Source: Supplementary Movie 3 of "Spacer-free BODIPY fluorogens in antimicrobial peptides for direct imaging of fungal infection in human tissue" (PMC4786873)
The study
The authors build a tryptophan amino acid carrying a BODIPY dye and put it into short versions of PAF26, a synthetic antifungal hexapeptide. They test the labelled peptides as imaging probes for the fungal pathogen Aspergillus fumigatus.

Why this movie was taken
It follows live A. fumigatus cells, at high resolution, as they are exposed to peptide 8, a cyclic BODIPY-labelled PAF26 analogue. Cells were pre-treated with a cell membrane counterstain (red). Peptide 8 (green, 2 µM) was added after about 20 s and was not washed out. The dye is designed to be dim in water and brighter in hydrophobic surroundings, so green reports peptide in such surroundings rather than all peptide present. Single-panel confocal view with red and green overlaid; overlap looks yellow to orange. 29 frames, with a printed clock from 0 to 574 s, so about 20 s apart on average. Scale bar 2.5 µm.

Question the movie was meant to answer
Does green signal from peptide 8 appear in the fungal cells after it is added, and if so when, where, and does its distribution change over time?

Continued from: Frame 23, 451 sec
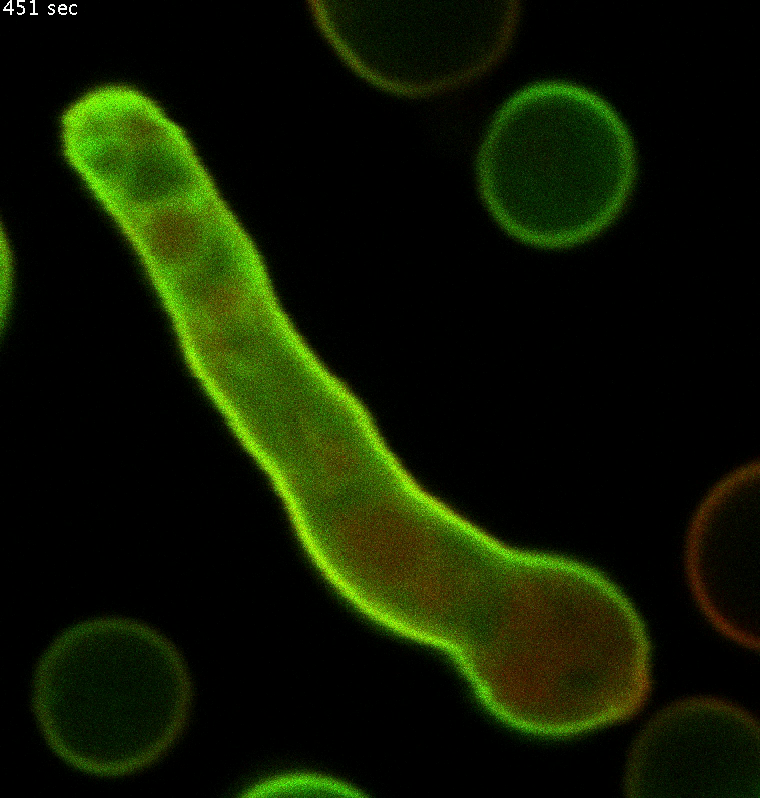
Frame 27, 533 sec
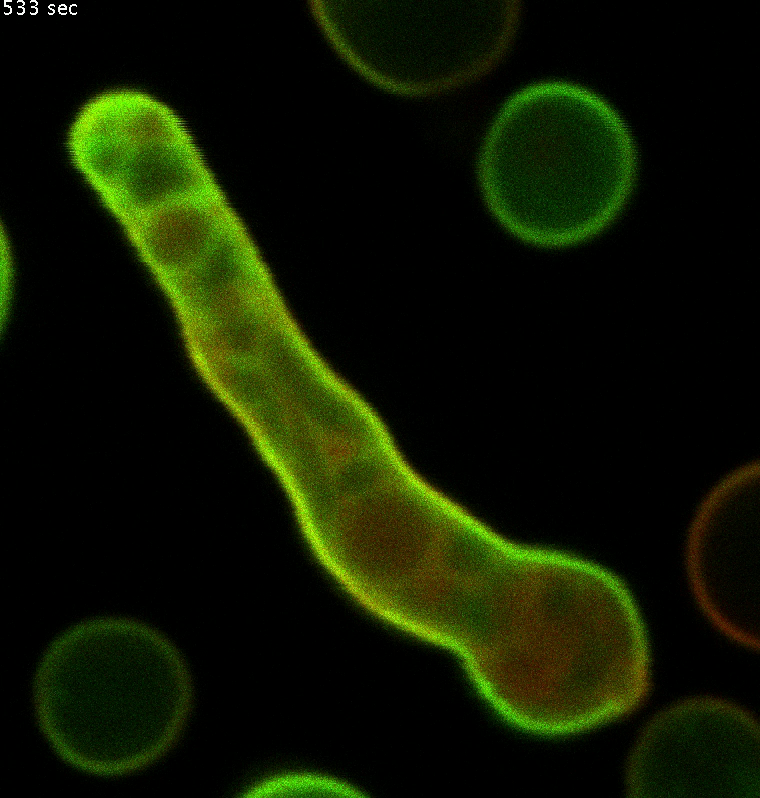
The germling's cytoplasm now carries both dyes, leaving its organelles as better-defined, poorly labelled spaces, which fits continued equilibration across a damaged membrane. From 451 s the change is gradual and clearest by 512 to 533 s. Peptide 8 is still strongest in the apical cytoplasm and envelope, sharply framing the dye-poor zone behind the apex. Further dark pockets emerge along the tube and in the spore body, probably vacuoles or other organelles that offer peptide few hydrophobic sites. The neighbouring conidia change little.

The distal round compartment, about 1 µm across, stays intact and peptide-poor. The basal-tube body is giving up counterstain while its surroundings gain it, so the body that was once the most strongly stained is now a rounded, paler disc, wider than before. It may be swelling and losing dye to nearby membranes. Nuclei and vacuoles both remain plausible.

Counterstain rises a little along the mid-tube rim while peptide signal there falls by roughly a sixth, so envelope labelling is no longer simply building up. The tube has lost a further 0.15 µm or so of length with little more narrowing: slow shrinkage without bursting or gross collapse.

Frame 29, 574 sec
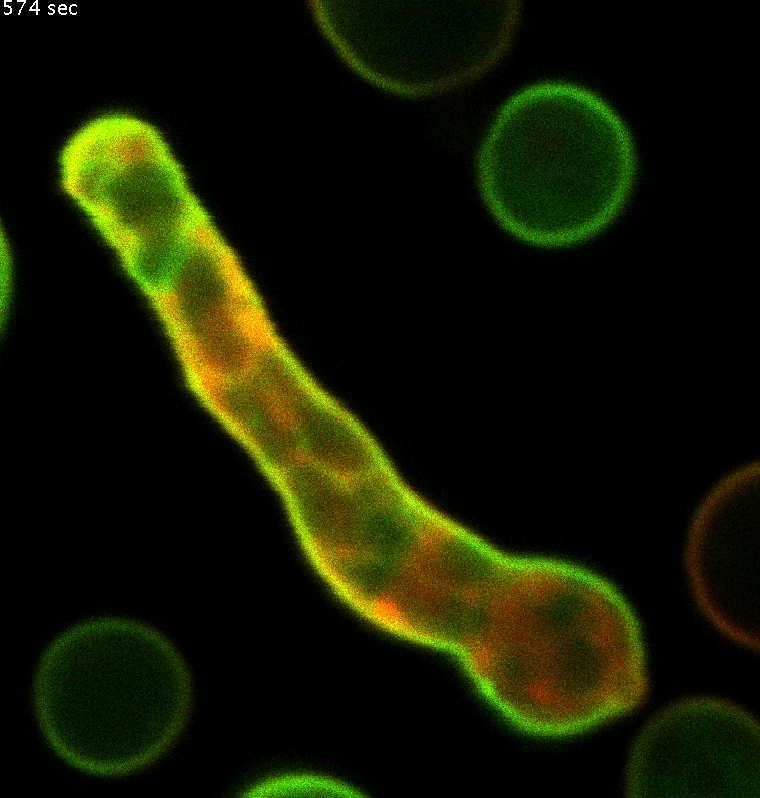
The germling appears to be losing its internal order, probably as its membrane barrier fails further. The change comes in steps. By 553 s the basal-tube body and the distal round compartment have lost counterstain and turned into dark pockets, the basal one still round with a crisp edge and the distal one no longer a clean peptide-poor disc. Dye-poor pockets also sharpen in the spore body. By 574 s counterstain has jumped along the tube and in the spore body, and the basal-tube body has given way to smaller pockets separated by stained strands. The neighbouring conidia barely change, so this is not a general brightness shift. Compartments emptied first and the surrounding cytoplasm flooded next; counterstain is probably binding membranes newly exposed inside the dying cell, collecting most in dense patches along the tube.

Rupture or fragmentation could explain the lost compartments, though some may have shifted out of focus as the tube moved. Peptide 8 remains strong at the apex and envelope and mixes with counterstain in the cytoplasm.

The cell also shrinks faster: in these 40 s the labelled outline shortens by about another quarter micron and narrows by some 5%. Loss of turgor is the likely cause. The cell neither bursts nor collapses flat.

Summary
The *A. fumigatus* germling meets peptide 8 first at its wall and plasma membrane, where BODIPY brightens on entering hydrophobic surroundings. At 0-20 s only the counterstain outlined the cells. Peptide signal was first visible at 41 s, weakly along the whole tube, and rose steeply by 82 s; the 61 s frame repeats the 0 s image and shows nothing about that time. The apex was brightest, but the rest of the tube largely caught up by about 225-287 s, leaving the spore-body side that faces the neighbouring conidia behind. Meanwhile counterstain accumulated in round internal compartments. By 410 s counterstain and, more modestly, peptide rose abruptly in the cytoplasm, framing dye-poor, vacuole-like spaces. Little peptide was added inside after that; counterstain dropped on all cells at 451 s, which only made peptide look stronger. At 553 s compartments lost counterstain, and by 574 s counterstain surged around pockets and strands, probably because the membrane barrier was failing and the cell dying, although no viability marker confirms this. From about 350 s the tube also shrank, ending some 0.7 µm shorter and, along most of its length, about 15% narrower. Loss in both dimensions makes falling turgor likely, though tilt may contribute to the shortening. The cell did not burst.

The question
Yes. Peptide 8 signal appears by 41 s, about 20 s after the planned addition, and its distribution changes. It marks the whole tube's envelope together, brightest at the apex (41-123 s), then most of the germling's envelope (184-287 s). Slow entry is likely from about 225-328 s, and peptide is convincingly in the cytoplasm from about 389-410 s through 574 s. Neighbouring conidia label mainly at their rims, unequally.

The movie answers timing and envelope labelling clearly, but internal location only partly. The early haze is mostly out-of-focus envelope, the organelles are unidentified, and the dim-in-water dye could hide peptide in aqueous spaces. It shows one germling, without a peptide-free control, so it cannot establish the entry route or prove that peptide caused the damage. A companion projection of cells after 15 min with peptide 8 shows some germlings filled brightly and others labelled mainly at envelopes and internal foci, so this cell's course need not be typical.

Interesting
1. The tube labels all at once, yet the apex fills fastest and the spore-body side facing other conidia slowest. New, thin wall or active membrane turnover may favour the apex, and poor access may shield the facing side. Moderately sure of the pattern, unsure of the cause. Test: image many randomly oriented germlings under controlled flow, with growing and arrested tips, and isolated spores.

2. Conidia bind peptide at their rims, yet show no internal reorganization like the germling's. Wall maturity or metabolic state may protect them. Confident about the difference here, unsure why, with only one germling. Test: compare dormant, swollen and germinated cells, and wall mutants, using a viability dye.

3. Counterstain fills compartments from about 184-205 s, well before clear peptide entry into the cytoplasm, and these bodies become peptide-poor discs and then lose their dye. In *A. fumigatus* given dye-labelled PAF26, the peptide appeared in spherical vacuoles within 5-14 min and did not overlap nuclei (PMC3549957). No peptide-bright vacuole appears here, so peptide 8 may enter differently, or its dye may stay dim inside them. The discs could be nuclei, or vacuoles. Confident they are internal, unsure of identity. Test: vacuole and nuclear markers, a peptide-free control, endocytosis inhibitors, and an impermeant dye to time membrane failure.

